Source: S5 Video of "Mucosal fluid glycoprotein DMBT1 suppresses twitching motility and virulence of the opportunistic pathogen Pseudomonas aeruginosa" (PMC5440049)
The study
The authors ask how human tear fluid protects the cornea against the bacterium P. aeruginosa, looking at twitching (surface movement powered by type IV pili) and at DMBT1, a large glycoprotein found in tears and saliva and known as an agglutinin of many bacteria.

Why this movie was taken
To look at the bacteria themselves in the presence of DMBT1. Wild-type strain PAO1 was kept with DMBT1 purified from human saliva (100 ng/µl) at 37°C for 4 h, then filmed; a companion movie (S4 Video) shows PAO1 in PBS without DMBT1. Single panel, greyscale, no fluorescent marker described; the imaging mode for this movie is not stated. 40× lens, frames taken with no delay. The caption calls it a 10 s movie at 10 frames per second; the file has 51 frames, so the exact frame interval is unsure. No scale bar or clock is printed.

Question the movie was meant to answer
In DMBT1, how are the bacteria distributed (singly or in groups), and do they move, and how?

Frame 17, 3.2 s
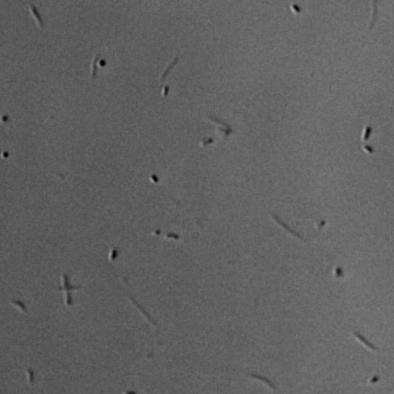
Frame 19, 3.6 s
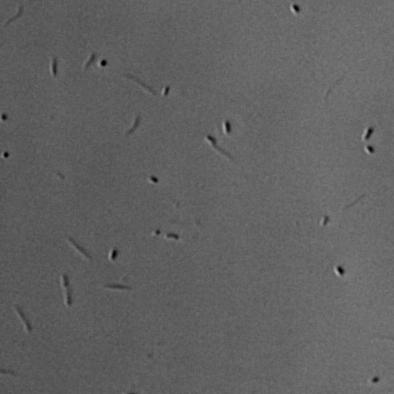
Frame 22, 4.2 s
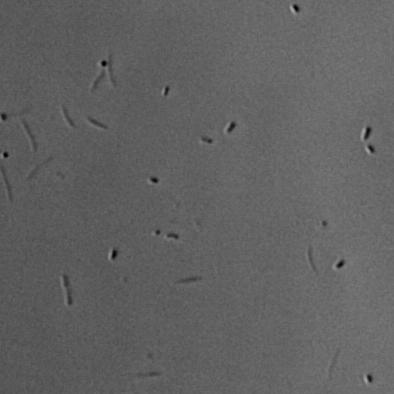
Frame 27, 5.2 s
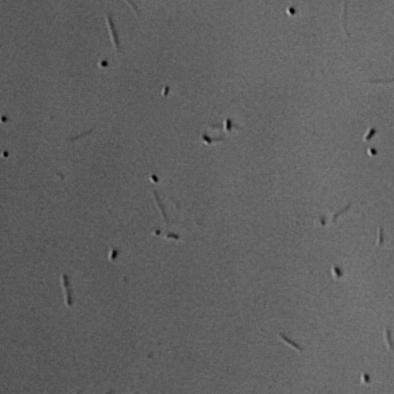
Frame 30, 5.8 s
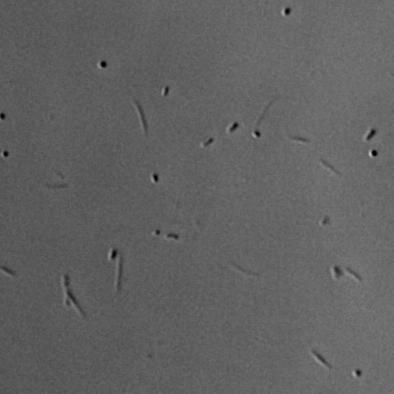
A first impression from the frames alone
An upright cell topples as a swimmer passes, then its body makes one slow full turn around the point where it stood. Seen: the cell is round and fixed from 0.0 to 3.0 s. It tips at 3.2-3.4 s as a swimmer crosses it and wobbles until about 5.2 s. Its centre then moves above, right (about 6.2 s), below (about 7.2 s), left (about 8.2 s) and back above (about 9.4 s) its former round position. The long axis points roughly radially throughout: upright, crosswise, upright, crosswise, upright. The loop radius is about half a cell length. Inference: one pole stayed anchored where the cell had stood, and the cell went from standing still to a slow clockwise turn (as displayed) of about 4 s. That is roughly four times slower than its spinning neighbour and well sampled, so its sense is not aliased. The notes saw only separate tilts. Slow turning could come from a flagellar motor working against surface drag, from stepwise pilus pulls, or from flow made by neighbours. It is also the clearest evidence here for one-pole holding in DMBT1.

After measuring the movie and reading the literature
Upright bacterium falls, then turns about its foot
One bacterium standing on end tips over in the moment a swimming neighbour meets it, keeps hold of the surface, wobbles for about two seconds, and then swings once round the spot where it stood; holding on by one end and turning are already known in this species, and the bump as cause is unproven because most such bumps did nothing.

Two things are not established: that the swimmer caused the fall, and that a flagellum drives the turn. What the film shows, in one cell, is clear.

For fifteen frames the cell is a round dark spot, a rod seen end-on, nearly still (SD 0.64 and 0.36 px). In frame 16 a swimmer's streak points at it; in frame 17 it is a faint blur with a streak leaving on the far side; in frame 18 it is a lying rod. Other attached cells stay sharp and the field does not shift.

The rod wobbles for eight steps (net -9 degrees), then from frame 27 to 48 swings through -360 degrees, clockwise as displayed, with 20 of 21 steps in that sense. At 0.2 s per frame this takes 4.2 s. The loop is centred 1.0-1.3 px from the standing spot, with radius about 6 px, half the body length. The body points radially to within a median of 7 degrees, and the inner pole is nearly still. The first reader's two refutation tests are passed, and one-pole holding is shown for this cell.

Did the bump matter? I counted contacts on standing cells. In S5, four cells met swimmers in about nine episodes and one fell. A cell at (102, 62) was met three times and stayed up. In PBS, about five episodes gave no fall, and another cell lay down with no visible contact. Contact is thus neither sufficient nor necessary. Yet the one S5 fall came in a contact frame, which would happen by chance about 8% of the time. I put contact as cause at about 55%.

What drives the turn? Thermal swinging fits poorly. The neighbour's flow was present during the idle wobble. Swimmer pushes come from several directions, though one crosses the rod as the turn begins. A flagellar motor is the likeliest drive: one-pole spinning at about 5 rad/s, lost without stators, is established. This cell, at about 1.5 rad/s, is slower and irregular. The neighbour is about three times faster, not four.

DMBT1 is not implicated: a PBS cell makes nearly a full turn about a fixed point.

The source paper does not discuss attached cells in these films. Round, pole-attached, wobbling and spinning cells are in print. Only the order of events in one cell is left as possibly new, and two key earlier papers could not be read. Many fields, with motor and pilus mutants, would settle it.

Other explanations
1. Brownian swinging about a loose pole. FOR: the wobble in frames 19-27 has zero net turn and 11-degree scatter, which looks thermal. AGAINST: a zero-mean walk with the observed RMS step (17.6 degrees) reaches a 360-degree range in 0.05% of runs; sign-flip P about 5e-5. The cell was picked after the fact among 18, and steps in the wobble are correlated (lag-1 0.63), so true P is larger. About 10%.

2. Type IV pilus pulls. FOR: pilus activity changes body tilt in a model; upright attachment is mostly pilus dependent. AGAINST: DMBT1 is reported to suppress twitching, and a full circle of steady steps is unlikely from pulls (inference). About 8% as drive.

3. Pushes or flow from swimmers and the spinning neighbour. FOR: a swimmer crosses the rod at frame 27 as the turn starts, and others touch it later. AGAINST: the neighbour was present in frames 19-27 without net turn; swimmers come from several directions, yet 20 of 21 steps share one sign. About 18%.

4. Spontaneous fall, swimmer coincidental. FOR: most contacts cause no fall, and one PBS cell lies down unprompted. AGAINST: about 8% chance of coincidence. About 40%.

5. Identity swap with the swimmer in the blurred frame 17. AGAINST: the new cell would have to dock within about 1 px of the old place. About 4%.

6. Drift, focus or display artefact: about 1%.

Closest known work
NEAREST: PMC6759568 (opened). DIC of P. aeruginosa: pole-attached cells look small and round, wobble on one attachment point, some spin (10-13% of attached cells; none in motABCD). Same: round standing state, one-point wobble, spinning. Left as new: the order in one cell (stand, fall in a swimmer's contact frame, idle, turn), not described in the passages read.

PMC7042694 (opened): one-pole spinning at about 5 rad/s; pili alter tilt in a model; spinning cells stand up before detaching. Differs: this cell falls before it turns, is slower, and stays.

PMC6855561 (opened): antibody-tethered cells mostly stop turning and lie down. Differs: here turning starts after lying down.

PMC4817248 (opened): tethered cells alternate CCW and CW, 1.36 and 1.17 s on average. Differs: this one keeps a sense for about 4 s but for one back-step.

PMC7949062 (opened): 76% of cells upright in PBS, 7% without pili. Same: upright state.

PMC12802323 (opened): cells may tip over in flow on arrival.

PMC6739395 (opened), PMC9210963 (opened): nothing relevant in the passages read.

Not readable: Conrad 2011 (PMC3072661) and Bennett 2016 (PMC4780565) are outside the open collection. Gibiansky 2010 was seen only as a reference. These are the likeliest places for the behaviour to be already reported.

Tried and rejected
Library orientation gave a false half-turn at frame 44; replaced by moment-based angles. Drift or focus rejected. Zero-mean random walk rejected. DMBT1-specific reading rejected. 'A bump topples standing cells' as a general claim rejected: 1 of about 9 episodes. The automatic contact count fails for crowded cells (S4 (197, 137), S5 (376, 148), S4 (134, 132) after frame 36), where neighbours fill the ring; these were left out. Circle fits for other attached cells were poor or showed no steady turn. Upright or spinning rates in PBS and DMBT1 were not compared: one field each.

